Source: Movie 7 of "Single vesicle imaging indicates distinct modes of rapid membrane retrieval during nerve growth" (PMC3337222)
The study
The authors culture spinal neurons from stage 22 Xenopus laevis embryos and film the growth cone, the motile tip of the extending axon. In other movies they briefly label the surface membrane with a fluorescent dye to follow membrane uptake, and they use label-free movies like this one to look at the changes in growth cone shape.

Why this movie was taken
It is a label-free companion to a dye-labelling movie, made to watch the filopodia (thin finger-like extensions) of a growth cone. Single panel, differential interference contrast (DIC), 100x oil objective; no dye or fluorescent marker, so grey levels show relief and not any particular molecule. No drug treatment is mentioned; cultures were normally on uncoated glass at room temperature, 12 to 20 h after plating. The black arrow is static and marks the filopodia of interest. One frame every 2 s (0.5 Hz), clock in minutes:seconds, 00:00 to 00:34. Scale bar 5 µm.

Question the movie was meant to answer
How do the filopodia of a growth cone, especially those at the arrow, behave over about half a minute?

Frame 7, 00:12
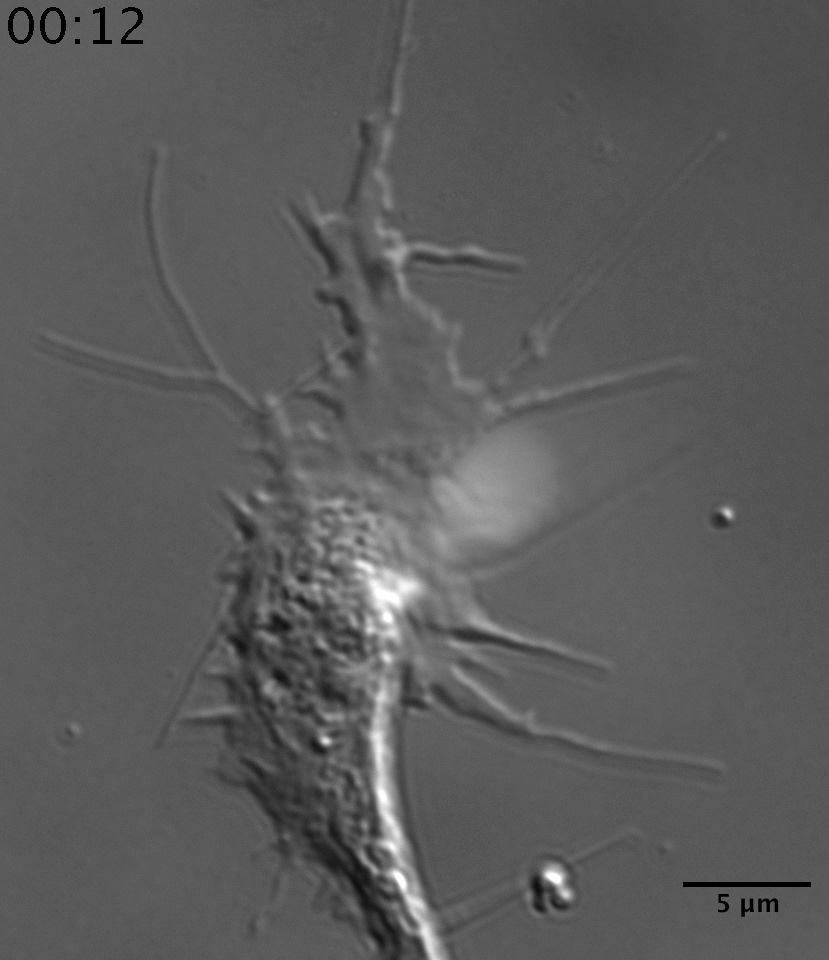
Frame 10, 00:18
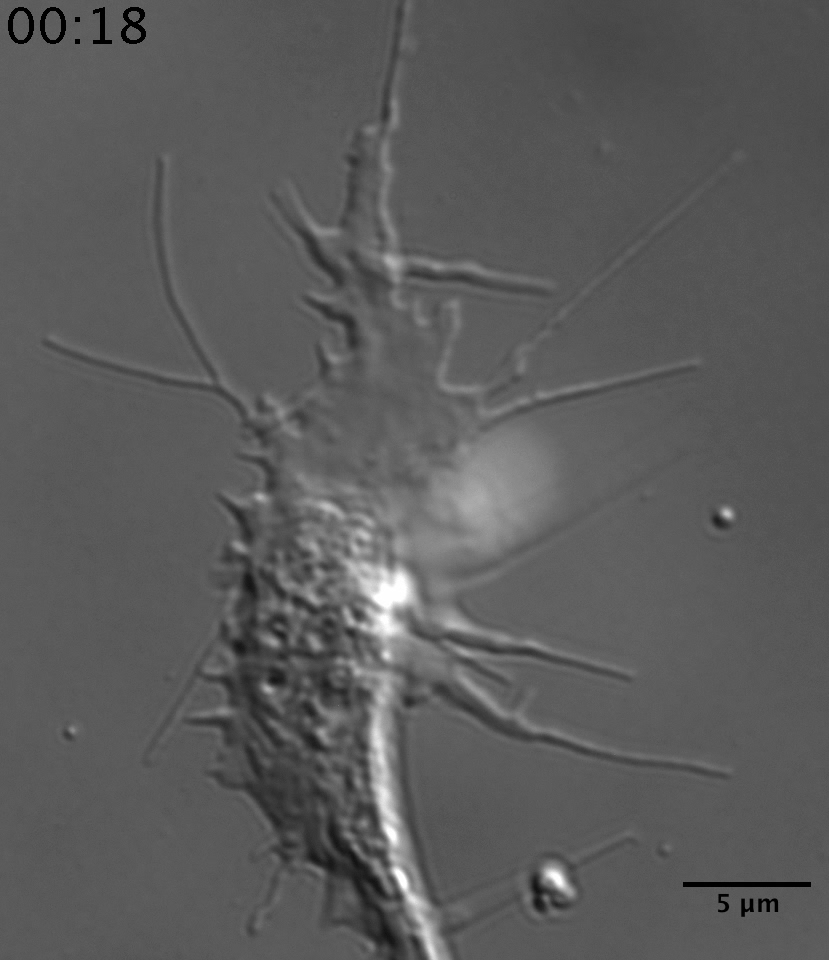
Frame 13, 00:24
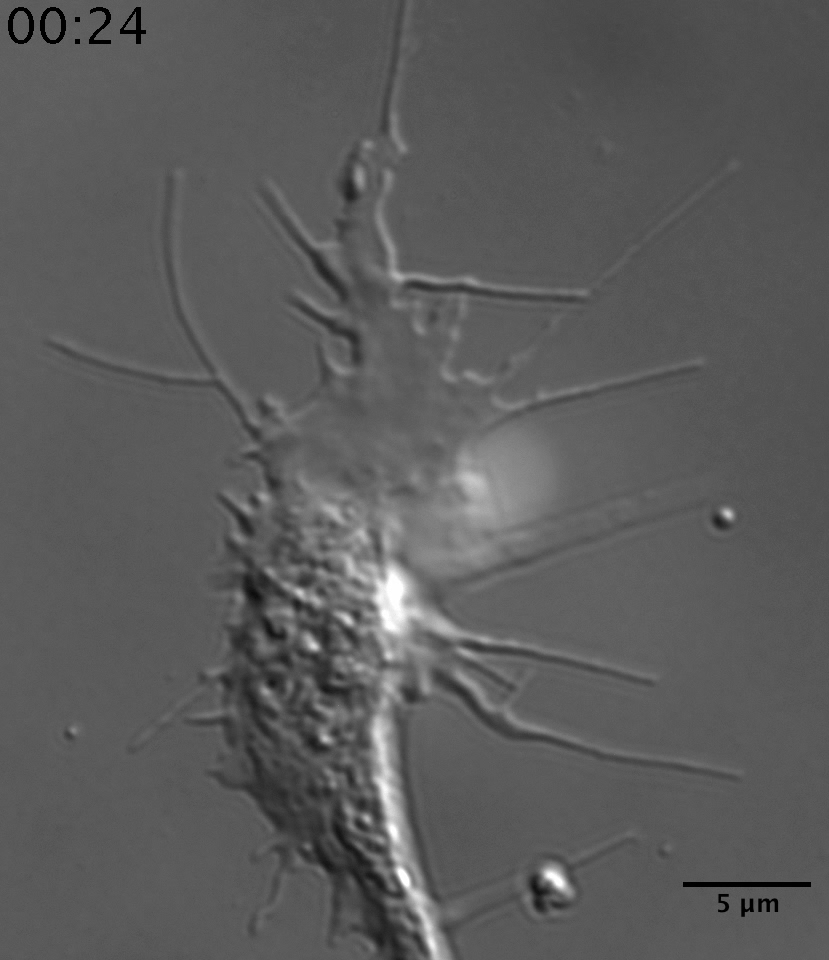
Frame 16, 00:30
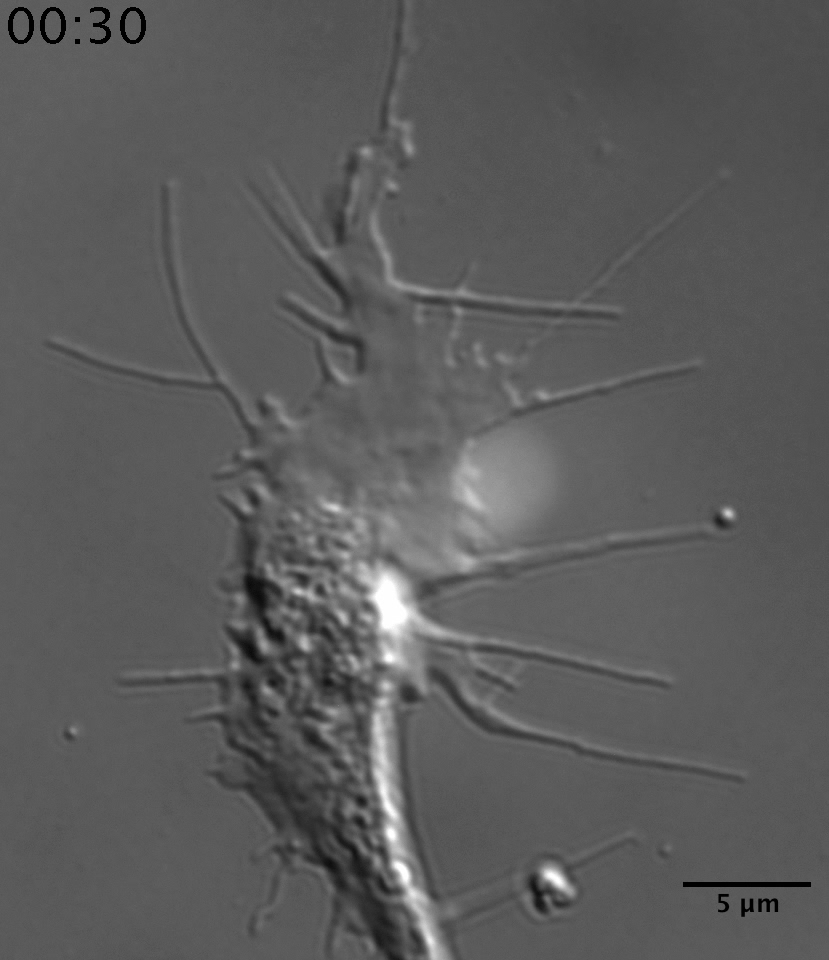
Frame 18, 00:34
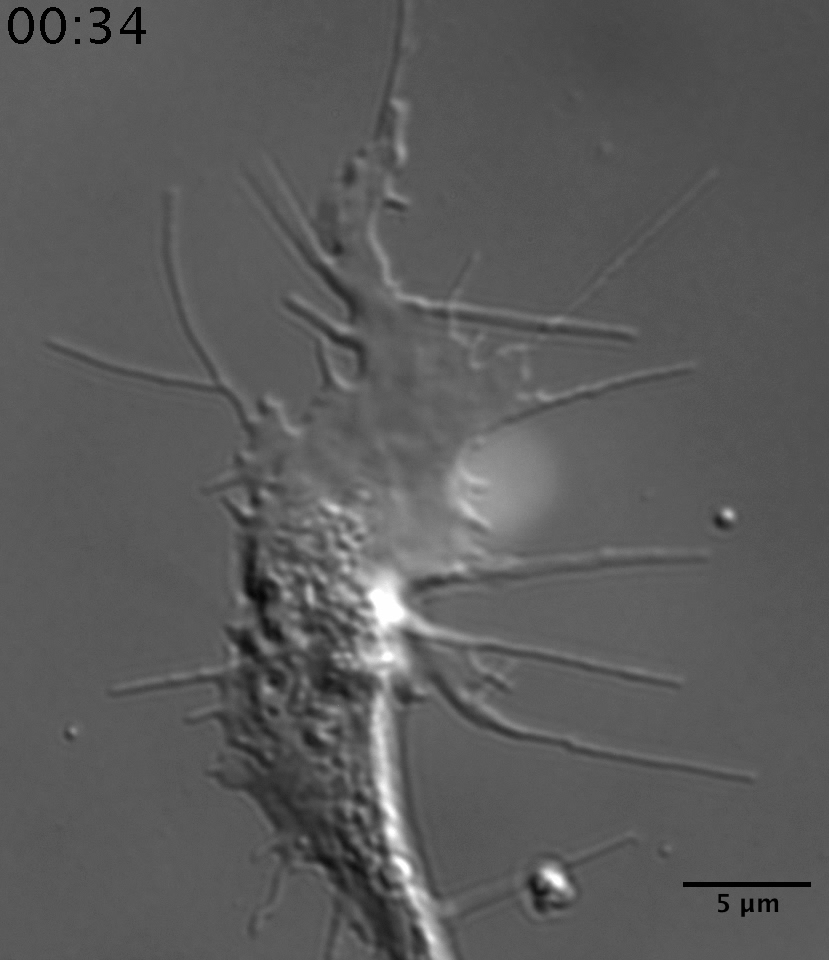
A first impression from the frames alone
A thick fold rises and flattens at the merger site about 16 s after zippering. Seen: the joined base widens, then from 00:22 a rounded body appears on one margin, lengthens to over 2 µm by 00:28 with a darker strip along it, and flattens by 00:30. Inference: zippering two shafts leaves excess membrane, which could be thrown into a ruffle and either unrolled or taken up in bulk. Its place on the merged base, after the merger, makes it a candidate link between filopodial capture and membrane retrieval. DIC cannot show closure or uptake, and one event could be coincidence.

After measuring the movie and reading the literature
Brief membrane ruffle beside two joined filopodia
In one growing nerve tip, a small ruffle rose beside two joined finger-like extensions about 16 seconds after they met and spread out again within seconds, and similar ruffles formed on edges where no joining was seen.

The tests that would settle cause or uptake were not possible here: counting folds at many merged and unmerged bases, and dye together with DIC. This is one fold in one cell.

A growth cone constantly throws up and flattens small ruffles along its edges. The question is whether this fold is something more: slack membrane left over when two filopodia join.

The fold is real. The two arrowed shafts touch at 2 s and look like one by 4 s. A dark knob shows on the left edge of their shared base at 18-20 s, and a bright and dark body at 22 s. Its DIC range, 37-62 grey levels before, climbs to 123 at 28 s and is back to 63 by 34 s; empty background gives 7-9. The bright part reaches 1.7 µm and the dark strip 2.3 µm. Drift and frame differences are stable. Flattening at 30 s is only partial.

Movie 5 is the same recording continued (correlation 0.99 with frame 16). A blurred flap lies beside the ridge at 30-36 s, a lobe with a sharp edge is in focus there at 38-40 s, and the material slides rearward. No lasting vacuole appears. I infer a raised sheet that came down. Bulk swallowing is unlikely; uptake of tiny vesicles cannot be judged.

The link to the merger is weak. Ridges form at edges with no merger seen in 3 movies, about 2 cells (Movies 2, 3 and 9), though on sampled frames, and the one in Movie 3 is larger and lasts longer. About two arrowed mergers in dye Movie 6 give bright puncta and no such fold, but follow-up is short. On this neck a larger second fold starts before the nearby filopodia meet, though that neck had merged earlier. Retraction of the shorter filopodium's stub, at about 4.6 µm/min, is a plausible setting, not a shown cause: it starts before the fold and nearly stops at its peak.

The paper reports lateral ridges that rise and collapse every one to two minutes, with vesicles in dye, and vesicles at the base in 23 of 35 filopodial fusions. Figure 5B is made from this movie and ends at 0:20 with the start of the fold in view, unremarked. Searches found no paper on folds set off by filopodial merger.

Verdict: the observation holds; the zippering interpretation is not supported. It is most likely one more ruffle of a type the paper describes, at an unreported place.

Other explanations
1. Slack membrane from zippering is thrown into a fold (first reader). For: right place, 14-18 s delay, 1 of 1 merger here. Against: 0 of about 2 arrowed mergers in S6 (short follow-up); ridges at margins with no seen merger. A larger fold on the same neck at about 66-84 s has a dark precursor by 58-62 s, before the nearby filopodial contact at about 64-66 s; that neck had merged earlier, so it is not a clean unmerged control. About 0.12.
2. The fold closes and is taken up in bulk. For: the paper reports vesicles after ridges and at the base of merged filopodia. Against: flap, refocused lobe, no lasting vacuole. About 0.07. Submicron uptake cannot be told from DIC.
3. Bunching of the retracting stub rather than a raised ruffle. For: overlaps retraction. Against: the blurred flap suggests a sheet out of focus; the stub has nearly stopped at the peak. About 0.1.
4. Focus, drift or splice artefact. Against: a check. About 0.01.

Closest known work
PMC3337222 (opened), nearest: same cell type and DIC; Fig 3 reports lateral ridges that rise and collapse, with vesicles in dye; Fig 5 reports vesicles at the base of merged filopodia. Left as new: only the place, a DIC fold on the base of joined filopodia, 1 event.
PMC8355319 (opened, passages): macrophage ruffles, most macropinosomes forming when ruffles collide; under PI3K inhibition, ruffles that look closed fall back. Same: ruffle shape alone does not prove uptake. Differs: cell type, 3D imaging.
PMC9068697 (opened, passages): cofilactin at growth cone filopodial bases; in the passages read, nothing on folds after mergers.
PMC11507850 (abstract only): review of ruffles.
PMC3705140 (abstract only): growth cone collapse modes.
Eight searches gave no paper on folds triggered by filopodial merger; many hits were not opened.

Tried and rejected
First lengths used a wrong scale bar row and a window that included neighbouring filopodia; redone in a check. Width of the merged base by threshold failed because neighbours entered the window. A dark-pixel count over the whole neck in the continuation is contaminated by filopodia sweeping through, so only the images were used for fate and the second fold. In Movie 3 the grey range saturates, so only strip length was used. No formal count of folds at merged versus unmerged margins: too few mergers. Other movies were inspected on sampled frames (every second in S3, every eighth in S9, selected in S2, S6), so a brief merger there could be missed.

